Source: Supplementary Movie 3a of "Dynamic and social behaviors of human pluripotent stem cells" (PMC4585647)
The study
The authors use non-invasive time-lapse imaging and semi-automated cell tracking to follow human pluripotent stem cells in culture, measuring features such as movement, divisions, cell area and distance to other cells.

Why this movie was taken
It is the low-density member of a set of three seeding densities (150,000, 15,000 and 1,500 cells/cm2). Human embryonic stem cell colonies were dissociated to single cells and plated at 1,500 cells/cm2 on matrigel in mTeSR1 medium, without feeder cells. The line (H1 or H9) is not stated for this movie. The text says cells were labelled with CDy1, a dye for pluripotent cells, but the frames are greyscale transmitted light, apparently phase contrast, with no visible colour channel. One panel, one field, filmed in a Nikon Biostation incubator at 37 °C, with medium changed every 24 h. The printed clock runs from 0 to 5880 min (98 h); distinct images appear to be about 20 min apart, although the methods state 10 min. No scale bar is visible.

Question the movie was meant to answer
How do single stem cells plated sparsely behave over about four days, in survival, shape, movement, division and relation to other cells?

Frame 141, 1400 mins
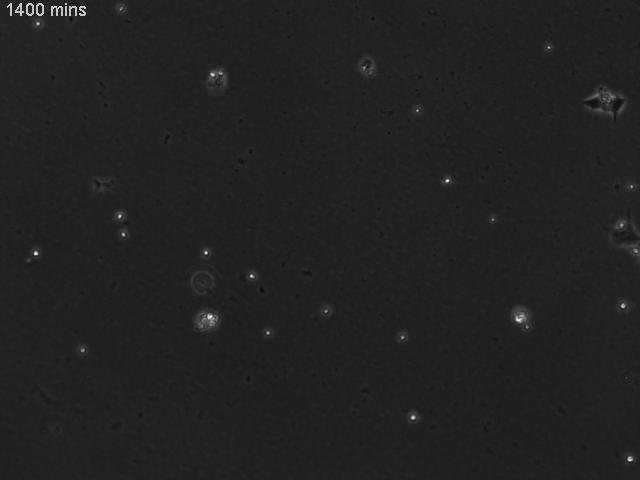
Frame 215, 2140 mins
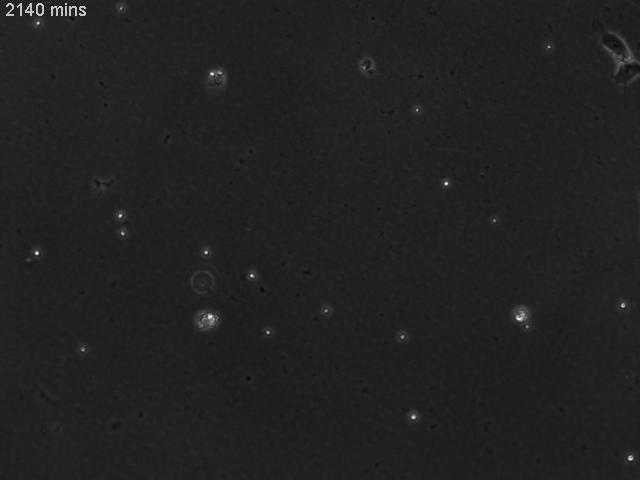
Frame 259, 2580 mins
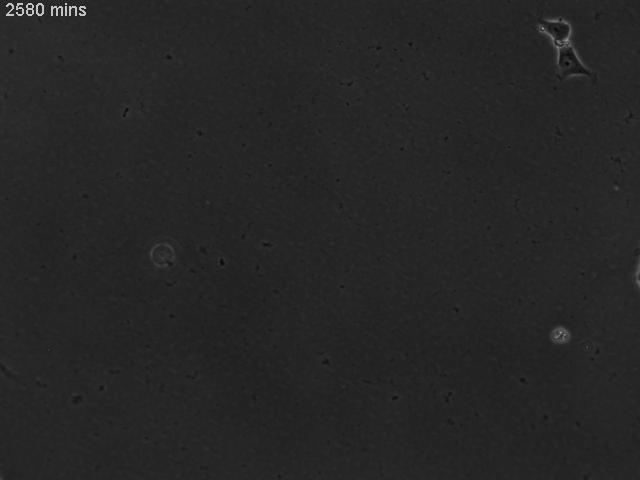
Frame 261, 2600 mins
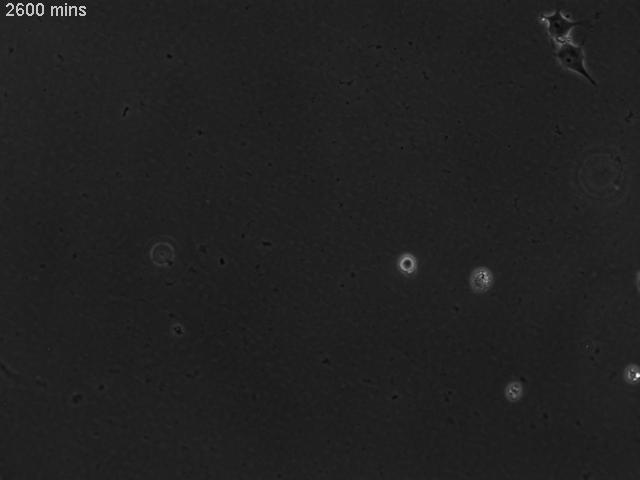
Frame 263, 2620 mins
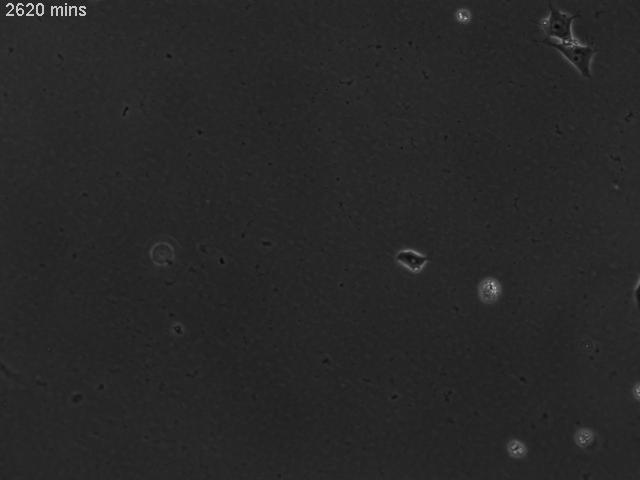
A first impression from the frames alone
Carried debris repeatedly sits at the junction between cells, in three separate groups. Seen: after the 750-760 min division, two bodies re-spread on either side of bright specks. The founder's specks ride on its arms before mitosis, then sit at the shared junction of its daughters, and the mass stays near the middle of the growing colony. The neighbouring group also holds its granular mass between its cells. Random sticking would scatter debris over arms and outer margins. Known: dorsal actin flow carries attached particles inward, and in other studies human pluripotent pairs can polarise an apical site at their shared interface. Inference: cortical flow may converge on the new contact, so the debris could be an unplanned marker of an early apical or low-flow focus. Passive trapping in a groove is the simpler alternative.

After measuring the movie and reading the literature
Carried debris often sits where stem cells touch
In 3 of 3 small groups of sparsely plated human stem cells in this movie, bright debris sat for a time where cells touch, but it was already near the middle of one lone cell and one large piece stayed on a colony's edge for about 13 hours, so an early apical site is not shown.

First, what is missing. No marker, flow or height is recorded, so cause is untested. The one comparison that could show junction preference beyond ordinary central position did not: a lone founder already had 61% of bright pixels in the central third of its axis against 41% of its area, and pairs did not differ reliably (p=0.09; 0.35 after thinning). Edge ranks were also similar before and after division.

What is seen. Sparse human embryonic stem cells pick up bright remnants: the founder around frame 25, a second cell at frames 71-73. In 3 of 3 groups debris sits at a cell contact for some time. In the founder's pair it does so in 13 of 14 resolvable stills between frames 119 and 267, two of them with an extra speck on the outer margin; one is on the margin, and three more stills cannot be resolved. In the right pair it is 3 of 7, with the specks then on a flank. In the neighbouring group the mass lies between the cells at frames 471-505. Scoring was by one unblinded eye.

The colony stage corrects the first reader. A dead-cell remnant joins the outer margin around frame 315, remains at or near the edge to frame 395, about 13 h, and becomes interior only as the colony re-spreads. The edge rank is at chance over 41 frames before 391, then about 0.9 after 431. The second large mass is likewise on the edge of the merged colony at frames 547-555 before lying further in.

Other movies. The clear repeat is 1 of 3 pluripotent-cell movies, movie 4a, 2 of 2 pairs in a chosen crop. One of these seems to form by meeting, and debris from the outer ends reaches the contact; one speck later leaves the upper pair's contact. The trisomy movie is partial, the mid-density movie shows no clear focus, and fibroblasts carry bright bodies too.

I infer ordinary inward surface transport plus lodging between cells, with cytokinetic flow possibly helping just after division. An early apical site is allowed but unsupported. The source text does not report debris position. I viewed Figs 1 and 2 and one supplementary diagram; Figs 3-7 and Supplementary Fig. S1, which shows this experiment, remained unseen when the calls ran out. No comparison paper was opened, so the nearest relatives rest on abstracts. The result is modest and mostly ordinary.

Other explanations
1) Cortical flow converging on a sister contact that is an early apical or low-flow site, about 0.1. For: waist position at frames 76-81 and 13 of 14 resolvable founder-pair stills at the contact. Against: central bias before division, flank position in 4 of 7 right-pair stills, outer specks at 131, 263, 267, 279, about 13 h at the edge for the largest mass, and gathering in an apparently non-sister pair. The required apical marker test cannot be run here.
2) Furrow-directed flow in cytokinesis as the main cause, about 0.1. For: 2 of 2 carried-debris divisions have specks near the waist soon after (frames 77, 119). Against: the apparently meeting pair in movie 4a.
3) Domed contacts or halos mistaken for debris, about 0.05. Against: specks followed from the substrate onto 2 cells. For: halos contaminate the score.
4) Internal granules or death of cells within the group, about 0.05 as main cause; frames 143-155 are not resolvable.

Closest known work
I opened NO literature paper besides the source; two attempted reads came after the limit. From titles and abstracts only: PMC5158079 (not opened), bacteria adhere at multicellular junctions on extruded apoptotic cells; same: dead-cell remnants at junctions; differs: established epithelium, bacteria. PMC6562445 (not opened), cortical flow of dividing Dictyostelium moves neighbouring cells to the furrow; same: surface flow to the division plane; differs: organism, no lasting junction. PMC4822036 (not opened), Rab35 couples first division of MDCK cysts to apical initiation; same: apical site at the sister contact; differs: 3D, no particles. Left as new at most: the description of carried debris at contacts in sparse hESCs. Five searches (33-36, 40) showed no such paper, which is weak evidence of absence.

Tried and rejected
Brightest-peak axis test set aside: field-clipped and near-round frames entered and halos can be the peak. Its pair values (88-90% of frames in the central third, against 60% for the single founder) are therefore not used; its edge ranks were also similar before and after division (0.64 single founder, 0.70 and 0.68 pairs), which goes against a junction-specific effect. Edge rank after frame 503 mixes two touching groups; after the merge medians are 0.63 (519-555) and 0.80 (557-581), not used as evidence. Drift rejected. Not done: blind scoring, measured scores in other movies, random-placement test for junctions in multicellular colonies.

